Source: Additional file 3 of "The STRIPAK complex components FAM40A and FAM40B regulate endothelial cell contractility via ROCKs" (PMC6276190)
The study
The authors use siRNA to deplete FAM40A, FAM40B or CCM3 in cultured human umbilical vein endothelial cells (HUVECs), and examine the actin cytoskeleton, cell junctions and behaviour in an in vitro angiogenesis assay on Matrigel. They also test Rho/ROCK signalling using inhibitors.

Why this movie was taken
It is one of six movies of the Matrigel assay (control, FAM40A or FAM40B siRNA, each with or without "Y"). These HUVECs received the non-targeting control siRNA and were seeded onto polymerised Matrigel 48 h later. "Y" is not spelled out in the caption, but is almost certainly the ROCK inhibitor Y-27632, used at 10 µM in this assay. Single-panel phase contrast, with no fluorescent marker; 4× or 10× objective (which one is not stated). Filming began 1 h after seeding, at 37 °C and 5% CO2, with one frame per 30 min for about 24 h (47 frames). No scale bar or clock is given.

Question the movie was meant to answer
How do control endothelial cells behave and arrange themselves on Matrigel over a day when ROCK inhibitor is present?

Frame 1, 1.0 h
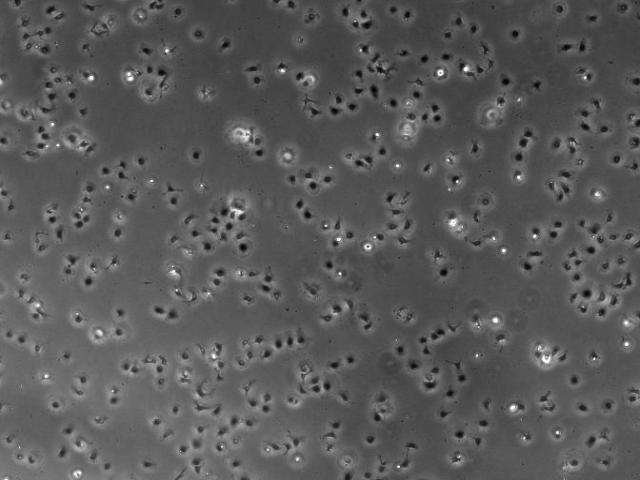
The system is a population of human umbilical vein endothelial cells settling on Matrigel, a soft basement-membrane gel rich in laminin and collagen IV. On such gels, endothelial cells normally bind the matrix through integrins, extend actin-rich protrusions, pull on the gel and their neighbours with actomyosin, and join into cords enclosing cell-free meshes. RhoA, acting through ROCK, supplies much of that pull: ROCK inhibits myosin light-chain phosphatase and, through LIM kinase, stabilises actin filaments. With FAM40A and FAM40B left intact by the control siRNA and ROCK presumably blocked by Y-27632, the movie asks what these cells can build when contractility is low but protrusion, largely driven by Rac and Arp2/3, remains available.

About an hour after seeding, the cells are in early attachment and no network exists. Most are still compact and rounded, lying singly or in loose groups and short rows that probably owe more to how they landed than to organised migration. A minority have begun to polarise, sending out short pointed processes, some toward a neighbour, as in the close-up. Scattered phase-bright cells and clumps are probably poorly attached or dying, or sit above the focal plane. Control cells filmed without Y are also mostly rounded and separate at this time, so none of this can yet be credited to ROCK inhibition.

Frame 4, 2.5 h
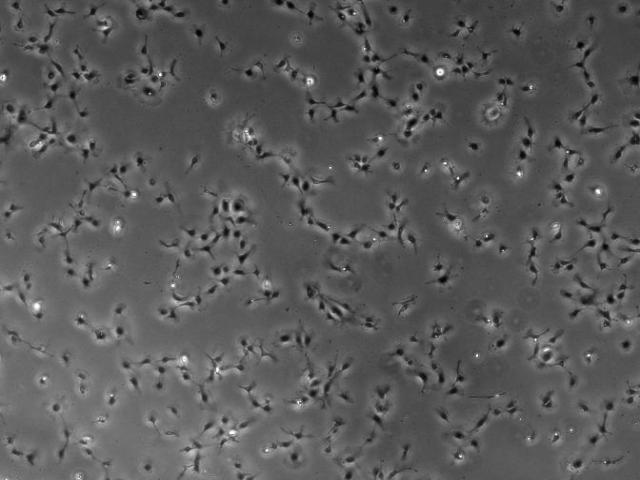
The endothelial cells are moving from attachment to polarisation and are linking into multicellular chains. Many compact cells have become spindle-shaped or branched by 1.5 h. By 2.0 h neighbours are joined end to end, and by 2.5 h several chains curve around cell-free areas, like the arc at mid-field. That arc and other chains largely follow rows already present at 1 h, so landing position probably seeds the pattern, while thin processes and short cell movements close the gaps.

Underneath, Rac- and Arp2/3-driven protrusion is probably exploring the laminin-rich gel, with contacts then stabilised by VE-cadherin, although phase contrast cannot show junctions. If ROCK is inhibited, this early linking does not need full ROCK activity; MLCK or MRCK could supply residual myosin pull. The long, thin processes could reflect weak retraction, but untreated HUVECs also elongate on Matrigel. Many cells remain isolated, so the network is still fragmentary.

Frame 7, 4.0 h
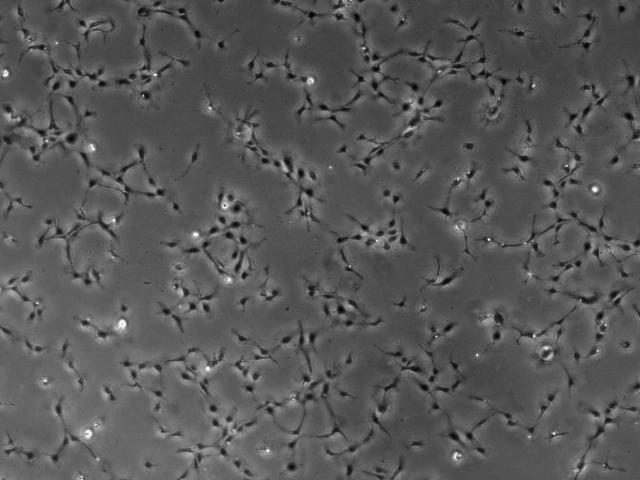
The endothelial cells are now remodelling their connections, breaking some links while lengthening and adding others. The mid-field arc opens by 3.0 h, and by 3.5 h its two halves are separate groups, each drawn in around its own cells. In the close-up, the lower side of a loose ring similarly detaches from the cluster above. Meanwhile, cells elongate and bridge gaps elsewhere: a long strand joins the network near one edge by 3.5 h, and small meshes become clearer by 4.0 h.

The arc's failure qualifies my earlier note: landing position gives a starting layout, but its links are provisional. Probably, young cell–cell contacts or thin processes give way as cells migrate toward better-connected neighbours. The drawing-in could reflect residual myosin pull despite ROCK inhibition, or simply directed crawling; phase contrast cannot separate these. Continued elongation fits protrusion with reduced retraction, though untreated HUVECs also do this. The network remains patchy, with many short, unjoined chains.

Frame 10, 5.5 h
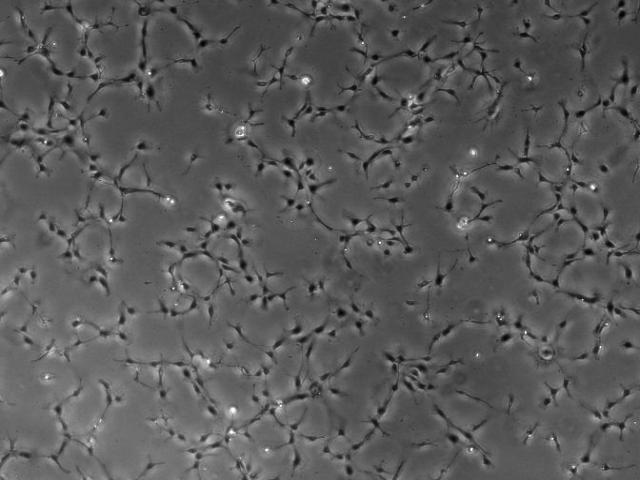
The endothelial cells are consolidating chains into meshes, although links are still turning over. In the close-up, an upper chain and a lower, separate group become the two sides of one cell-free space by 5.0 h, and by 5.5 h cells line most of its rounded margin. Nearby, a staggered row becomes an almost straight cord with thin bridges between cell bodies. Elsewhere, a thin strand joins the central diagonal chain to the neighbouring cluster by 4.5 h, and an arc connects a small group to the network on one side by 5.0 h.

Straightening and rounding suggest cells are aligning along one another and perhaps bearing tension. Residual myosin activity or pulling by crawling cells could supply it, but gel deformation and force are not measured. A second, older loose ring beside this space moves the other way: its flank parts from the small cell group below by 4.5 h, and although a process from its other side reaches toward that group, a gap remains at 5.5 h. Cord assembly therefore remains possible under presumed ROCK inhibition, but many chains are still unjoined.

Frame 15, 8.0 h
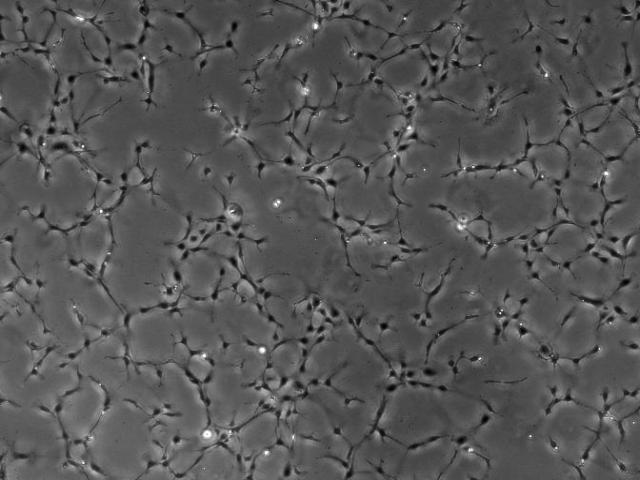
The endothelial cells are now joining separate meshes into a larger network through shared branch points. In the close-up, a small group closes the open lower end of one mesh and sends a narrow strand downward; by 7.0 h this meets chains from two other groups. By 8.0 h it is a straight cord ending at a multi-armed node. A diagonal cord likewise connects the central cluster to the group below it, and a large mesh beside that group is nearly enclosed.

Growth still comes with loss. The well-formed ring beside the node opens on one side after 7.0 h as cells gather above the gap, and the older loose ring loses a flank while its upper cells align into a nearly straight cord. Cells also divide as they build: two neighbours round up and turn phase-bright at 6.5 h, and by 7.0 h each has been replaced by a touching pair of small dark cells.

Probably, protrusions find neighbours and cells then crawl along these bridges, reinforcing some and thinning others. Straight cords meeting at nodes would fit tension from residual myosin, but cell alignment alone could produce them. Many cells remain spiky and branched; control cells without Y look spiky at this stage too, so that shape alone does not reveal weakened retraction.

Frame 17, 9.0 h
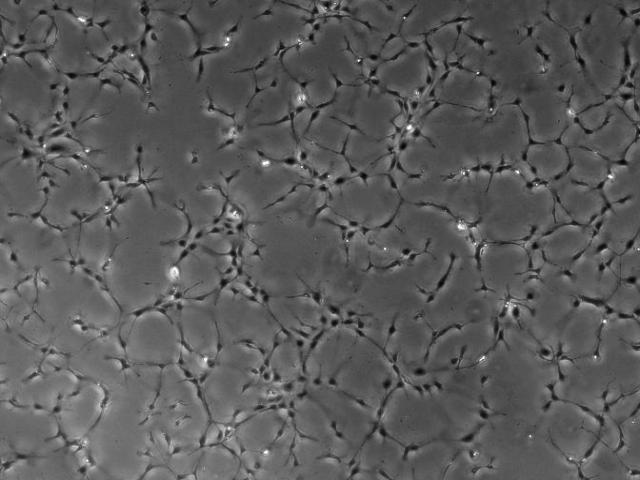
The endothelial cells are linking previously separate parts of the network while still dismantling weaker edges. By 8.5 h a cord spans the gap between the central group and the network beside it, and by 9.0 h the mesh just below that central group is outlined almost all round. In the close-up, cells from the cluster above and the group below form the missing flank of an open mesh, which becomes a rounded, lined space. A new branch also descends from its lower edge.

The losses continue: the neighbouring mesh loses one flank between 8.5 and 9.0 h, leaving an isolated cell, while a thin strand appears on its opposite side. The large mesh I called nearly enclosed now has a wider gap in its upper edge.

Flanks change within 30 minutes, which fits protrusion and crawling along existing cells; residual myosin pull may round the enclosed spaces. One compact cell becomes round and phase-bright by 9.0 h, either detaching, dying or entering mitosis.

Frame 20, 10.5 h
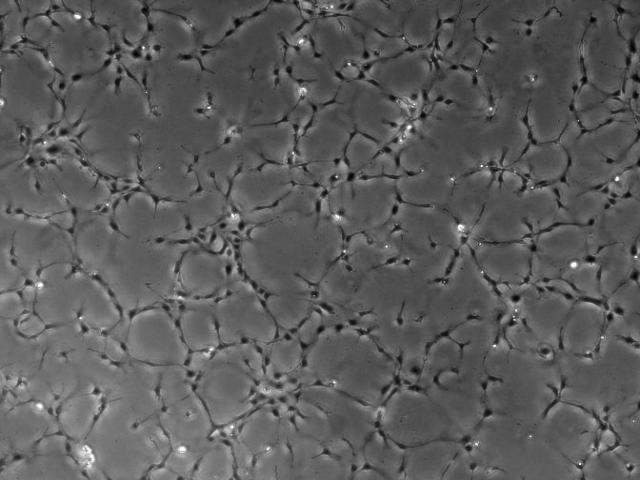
The endothelial cells are enclosing larger, rounder meshes while redirecting connections around established nodes. Below the phase-bright node in the close-up, a descending cord swings sideways and joins neighbouring cells, closing a mesh by 10.5 h; a previously separate elongated group also attaches to that node by 10.0 h. The older loose ring becomes a rounded, cell-lined space, and a wide lower mesh gains a continuous bottom cord.

Detached ends shorten quickly. The branch I described descending from the rounded mesh loses its hold on the long cord by 9.5 h and shrinks to a stub, while that cord breaks at its far end by 10.5 h, where a compact cell caps it. Such recoil or retraction suggests some contractility or elastic tension survives presumed ROCK inhibition, perhaps through MLCK or MRCK, although crawling could contribute.

The rounded bright cell is two-lobed at 9.5 h, and by 10.0 h two small dark cells sit touching in its place. One cell rounding, splitting and flattening as two within about an hour is best explained by mitosis, so cells can divide within a mesh wall.

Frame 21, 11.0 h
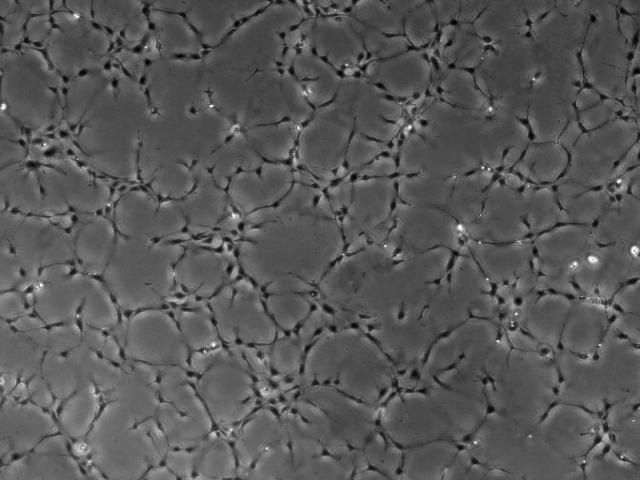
The endothelial cells are closing the central mesh while exchanging connections at its margins. A thin crossbar now spans its lower gap, and above it a cord joins two separate groups to enclose a smaller rounded space.

In the close-up, the strand from the central network to the phase-bright node loses its hold and shortens, while a cell below the node sends a process into the gap without bridging it. The node's upper arm disappears as a similar elongated process hangs from the cluster above; a cell may have switched partners. That cluster's mesh becomes a smoother ring, but the mesh I described closing below the node loses continuity along its floor. Probably, protrusions find new partners while weak contacts release, with residual tension smoothing well-attached margins despite presumed ROCK inhibition.

Two compact, loosely connected cells become round and phase-bright in place. Mitosis, detachment or death could explain this. A neighbouring cell that was a single bright sphere at 10.5 h is now two bright lobes side by side, which fits a cell splitting in cytokinesis better than one breaking up in death.

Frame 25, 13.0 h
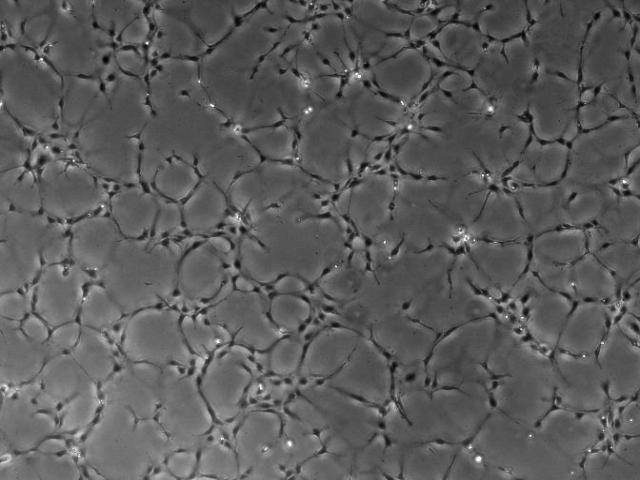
The endothelial cells are turning an open region beside the phase-bright node into a linked set of meshes. In the close-up, elongated cells bridge the upper ring and the long cord by 12.0 h; the cord's descending branch, free-ended then, joins the lower chain by 12.5 h. A further branch subdivides the space beside it. Elsewhere, an open cup becomes a round, cell-lined ring by 13.0 h.

The central mesh keeps a firmer lower margin, but the arc separating it from the mesh above breaks by 12.5 h, merging the two spaces. The phase-bright node becomes more compact as its link to the cluster below breaks. Probably, cells crawl into better-connected cords while unsupported bridges release; residual contractility could help compact the node despite presumed ROCK inhibition.

The two-lobed cell seen at 11.0 h has become two spread cells by 11.5 h, and one of its bright neighbours gives two compact dark cells by 12.0 h. Both look like completed divisions, and the daughters re-spread and attach within about half an hour. The other bright cell, at the edge of the view, also darkens but cannot be followed.

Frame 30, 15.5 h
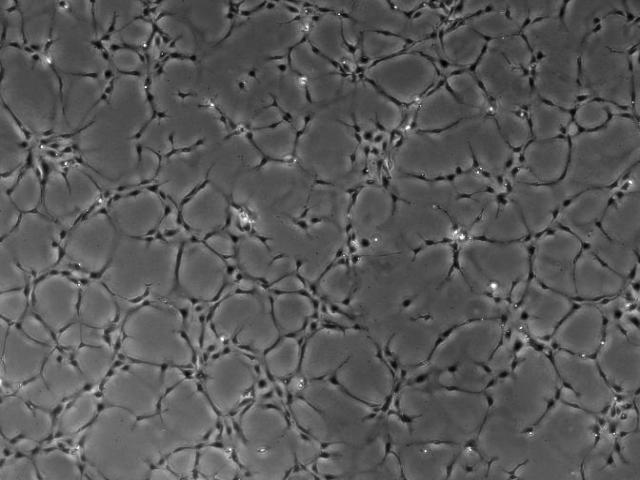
The endothelial cells are subdividing and strengthening the network in one region while bridges fail elsewhere. In the close-up, cells gather across the open top of one mesh and close it by 14.5 h, while a descending cord divides the space below. A small, isolated branched group extends processes both ways, and by 15.5 h it bridges the neighbouring chain and a multi-armed node. Floating groups can therefore still be incorporated late, and the nearby floor cord straightens.

The ring that closed by 13.0 h is open by 14.0 h, leaving a spiky, branched group above the gap. The central mesh loses its upper cord, and the long cord near the top breaks, merging spaces. The central cluster meanwhile gathers into a broader patch.

Probably, cells are being redistributed into well-anchored cords, where several attachments share load, while single-cell bridges release. Straight cords fit residual tension despite presumed ROCK inhibition, but persistent long processes still fit weak retraction; neither is specific.

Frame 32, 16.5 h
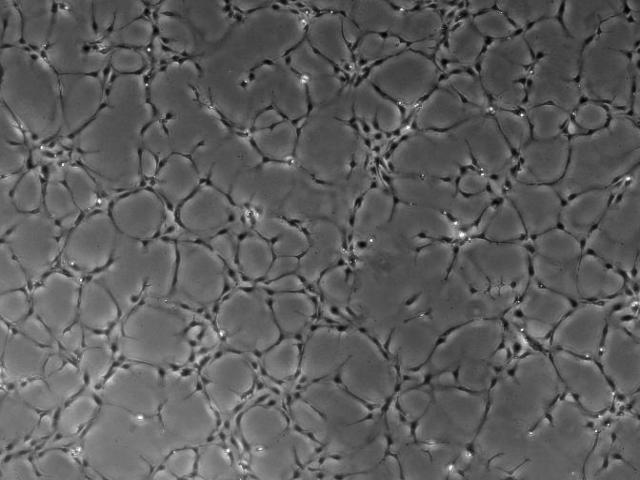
The endothelial cells are still recruiting isolated neighbours, even as they lose established partitions. A small free-lying group near the central network becomes part of an arc enclosing a mesh by 16.5 h, and a separate branched group above the paired rings does likewise. Scattered cells near the top align into a chain. Small rings also form below the phase-bright node's side of the network and within the multi-armed node above it.

In the close-up, a diagonal chain pulls away from its node by 16.0 h; its cells gather at the node and two spaces merge by 16.5 h. The thin lower strand survives, qualifying my earlier note: bridge thickness alone does not predict stability. Nearby, a compact flank opens into a little ring. Probably, crawling and anchorage strength decide which links last, with residual tension aiding withdrawal despite presumed ROCK inhibition.

A round, bright cell below the phase-bright node gives way to small, spiky cells by 16.0 h. Division and re-spreading is plausible but untraceable.

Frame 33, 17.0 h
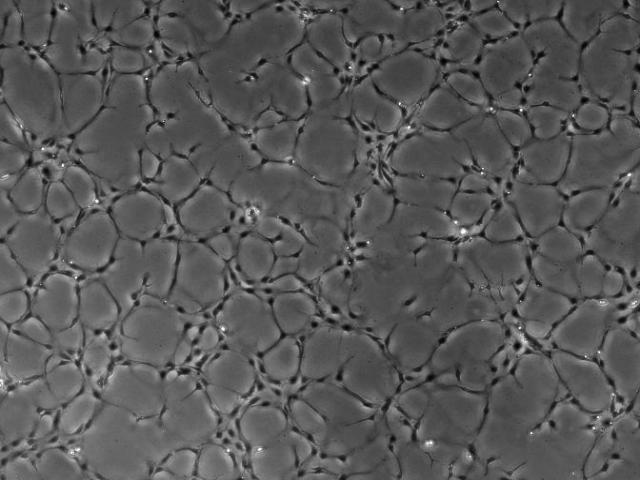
The endothelial cells are rounding and closing small meshes on one side of the network while weak chains elsewhere come apart. In the close-up, a free-ended cord curves under an open mesh to form most of its floor, and cells beside a tangled junction rearrange into a smooth ring. A neighbouring little ring breaks up into a looser cluster around several small spaces. Near the phase-bright node, another ring opens as cells line a new mesh between it and the node.

The node loses its downward arm, leaving a small branched group nearby, and the chain I described near the top has already split. Such losses within 30 minutes fit poor anchorage, with residual tension or crawling withdrawing the cells despite presumed ROCK inhibition.

A round, bright cell on the thin lower bridge is replaced by a small, spiky cell, and the bridge persists. Re-spreading, perhaps after mitosis, is plausible, but no daughters can be traced.

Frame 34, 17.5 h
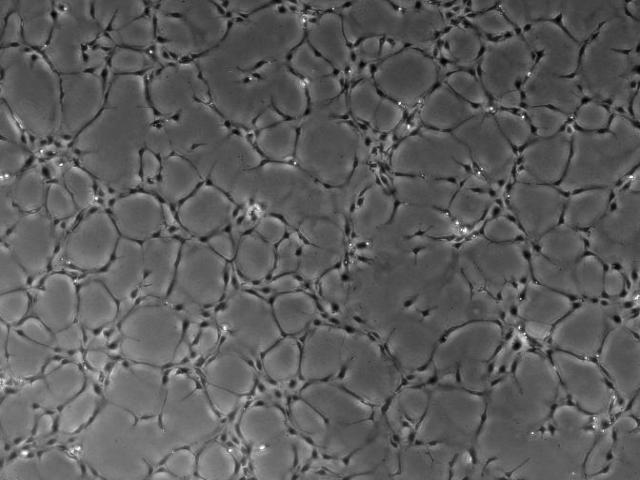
The endothelial cells are dividing open spaces with new, very thin bridges and tightening small meshes. In the close-up, a cord cell with only a short downward spur at 17.0 h now reaches a small cell group below it, while a chain on the opposite side extends into a tangled junction and becomes an almost straight strand. A process this long within 30 minutes suggests rapid actin-driven protrusion, although the small group could have helped bridge the gap.

Beside the phase-bright node, the newly lined mesh becomes a closed, round ring. An arch-shaped mesh near the bottom also gains a thin floor. Links still fail: a crossbar above the multi-armed node disappears, apparently merging two spaces, and a cord near the top loses its upper attachment.

Straightening and rounding again fit residual tension, while long, fine processes fit protrusion with weak retraction under presumed ROCK inhibition; neither proves it. Most larger cords persist, so remodelling is concentrated at free ends and thin links.

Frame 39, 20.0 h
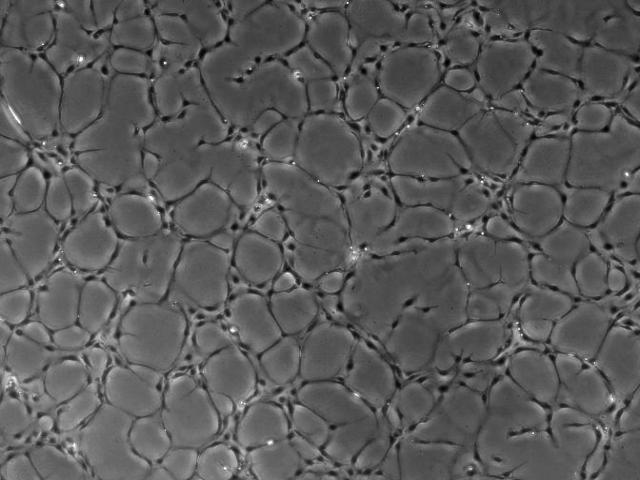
The endothelial cells are completing meshes from free-ended cords, and many established rings keep their outlines. In the close-up, two cords dangling beneath an open space meet by 18.5 h, and the space is rounded and cell-lined by 19.0 h. Cords below then enclose a smaller mesh by 20.0 h. Beside the phase-bright node, the small branched group left stranded earlier lies within a nearly straight cord by 19.0 h, linking that node to the central network. Near the top, a free pair becomes part of a chain reaching into an open space.

The very thin bridge that appeared at 17.5 h does not last: its cell stretches, then shortens to an isolated spindle by 20.0 h. Fine processes can therefore still retract, probably through residual myosin pull or loss of adhesion despite presumed ROCK inhibition.

Two cells in the largest space remain cut off from the network. A third cell, on the cord bordering that space at 18.5 h, lets go by 19.5 h and crawls as a spindle toward them, so cells can leave the network as well as join it. A chance contact or a soluble or matrix-borne cue could draw it there; the movie cannot tell which.

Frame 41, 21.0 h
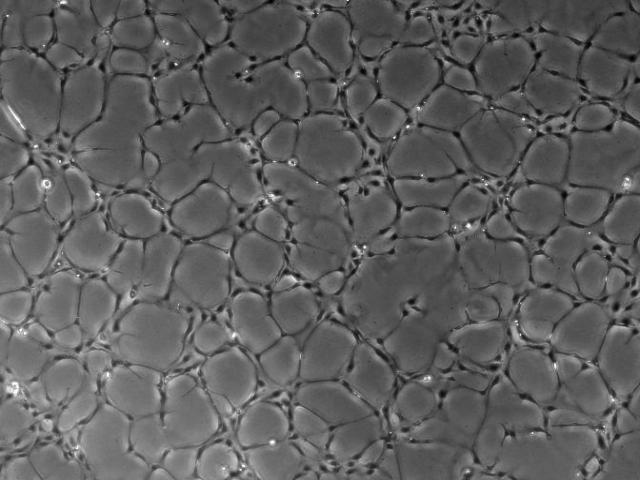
The endothelial cells are still recruiting isolated neighbours, while partitions and ties to older clusters continue to fail. In the close-up, a lone spindle, probably the cell from the failed thin bridge, lengthens by 20.5 h. By 21.0 h it hangs from the floor of the ring above as a straight strand that nearly splits the space below. A retracted cell can thus try again, probably through renewed Rac/Arp2/3-driven protrusion. Lower down, a cord keeps only a free, pointed end, and two meshes merge.

The phase-bright node loosens into separate spread cells by 21.0 h. The chain along the top of the largest space breaks beside it, leaving a stub, while the remaining cells line the rounded mesh above. Within that space, the spindle that left the bordering cord reaches the two stranded cells, making a branched group of three. By 21.0 h another cell on the bordering cord has extended a long process that meets the group, so the network and the stranded cells are reaching for each other.

Residual contractility or crawling could drive these withdrawals despite presumed ROCK inhibition. Most larger rings persist, so late turnover remains local.

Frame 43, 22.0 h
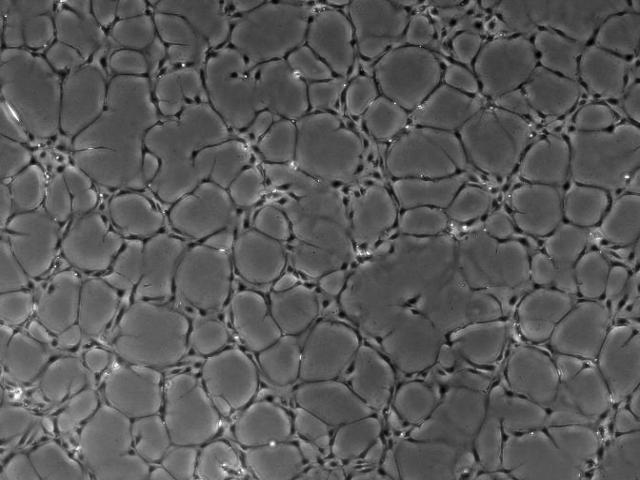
The endothelial cells are restoring a failed link and closing further meshes, so late detachments remain reversible. In the close-up, the free-ended cord contacts the chain beside it by 21.5 h; by 22.0 h that junction closes a rounded mesh, and a thin process continues from the cord toward cells below. Nearby, a fine partition shortens to a stub while cells form a firmer crossbar beneath it. Elsewhere, a strand encloses a small ring beside the central cluster, and a free-ended group near the bottom gains a descending cord to the chain below.

Probably, anchored cells keep probing with Rac/Arp2/3-driven protrusions, and contacts that catch become load-sharing cords. The partition's withdrawal and the ring's rounding fit residual tension despite presumed ROCK inhibition, though crawling could contribute.

A round, bright cell above the closing mesh gives way to a spindle-shaped cell, which favours re-spreading over death; division is unproven. The process that had met the stranded group shortens by 21.5 h, isolating its three cells again, but by 22.0 h one of them stretches its own process toward a node on the opposite side. Most larger rings persist.

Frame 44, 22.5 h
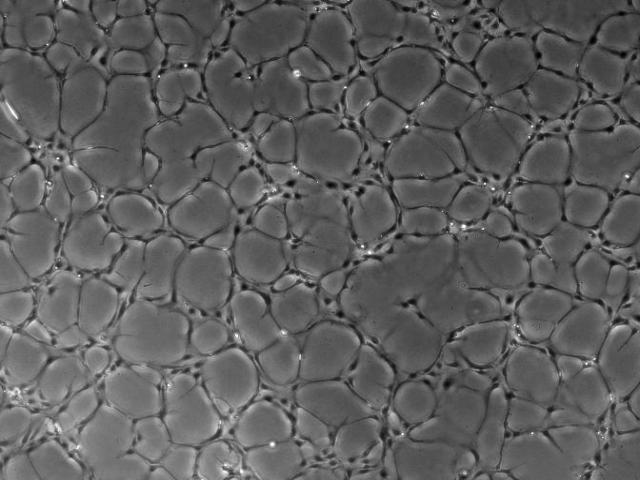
The endothelial cells are keeping most of the network in place while a few weakly supported links change. In the close-up, the crossbar I called firmer now looks thinner and bowed, and the roof of the broad mesh below it becomes notched beside the thick foot of the neighbouring cord, so that link was not yet stable. Above it, an elongated cell extends up toward the stub of the failed partition and nearly reaches it, suggesting that the partition is being rebuilt. Near the bottom, a descending cord now runs more continuously from the upper chain, outlining a mesh beside it.

Probably, anchored cells are still probing by actin-driven protrusion while load shifts among their contacts; residual tension could bow or thin the crossbar despite presumed ROCK inhibition. The round, bright cell beside the broad mesh gives way to small, dark, spread cells. Re-spreading after mitosis is plausible, but the daughters cannot be traced. In the largest space, the outermost of the three stranded cells has straightened, and a very fine tip from it appears to reach the network node, possibly a first contact.

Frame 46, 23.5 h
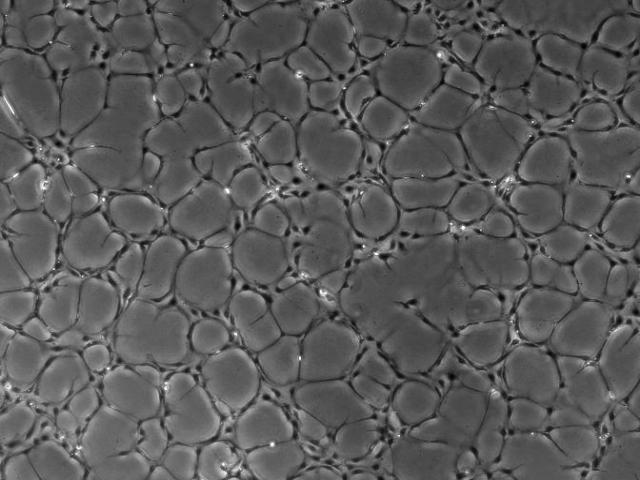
The endothelial cells are repairing partitions and still reaching for isolated neighbours almost a day after seeding. In the close-up, the partition being rebuilt becomes a continuous cord, while the thinned crossbar regains a smooth, curved outline joined to the neighbouring cord's foot, so its weakening was temporary. A cell then extends a process down from the roof notch into the broad mesh, opposite a small rise from its floor, possibly the start of another partition. The outermost cell of the stranded group lies along the gap and by 23.5 h joins the node with a thicker process, so the fine contact of 22.5 h is being reinforced.

Probably, actin-driven probing from anchored cells continues while residual tension rounds the repaired margins, despite presumed ROCK inhibition.

Near the top, two neighbouring dark cells both round up and turn bright at 23.0 h, and four small dark cells occupy the site by 23.5 h. Two becoming four points to a pair of near-synchronous divisions, perhaps of sister cells, although half-hour sampling cannot show the furrows. Most large rings persist.

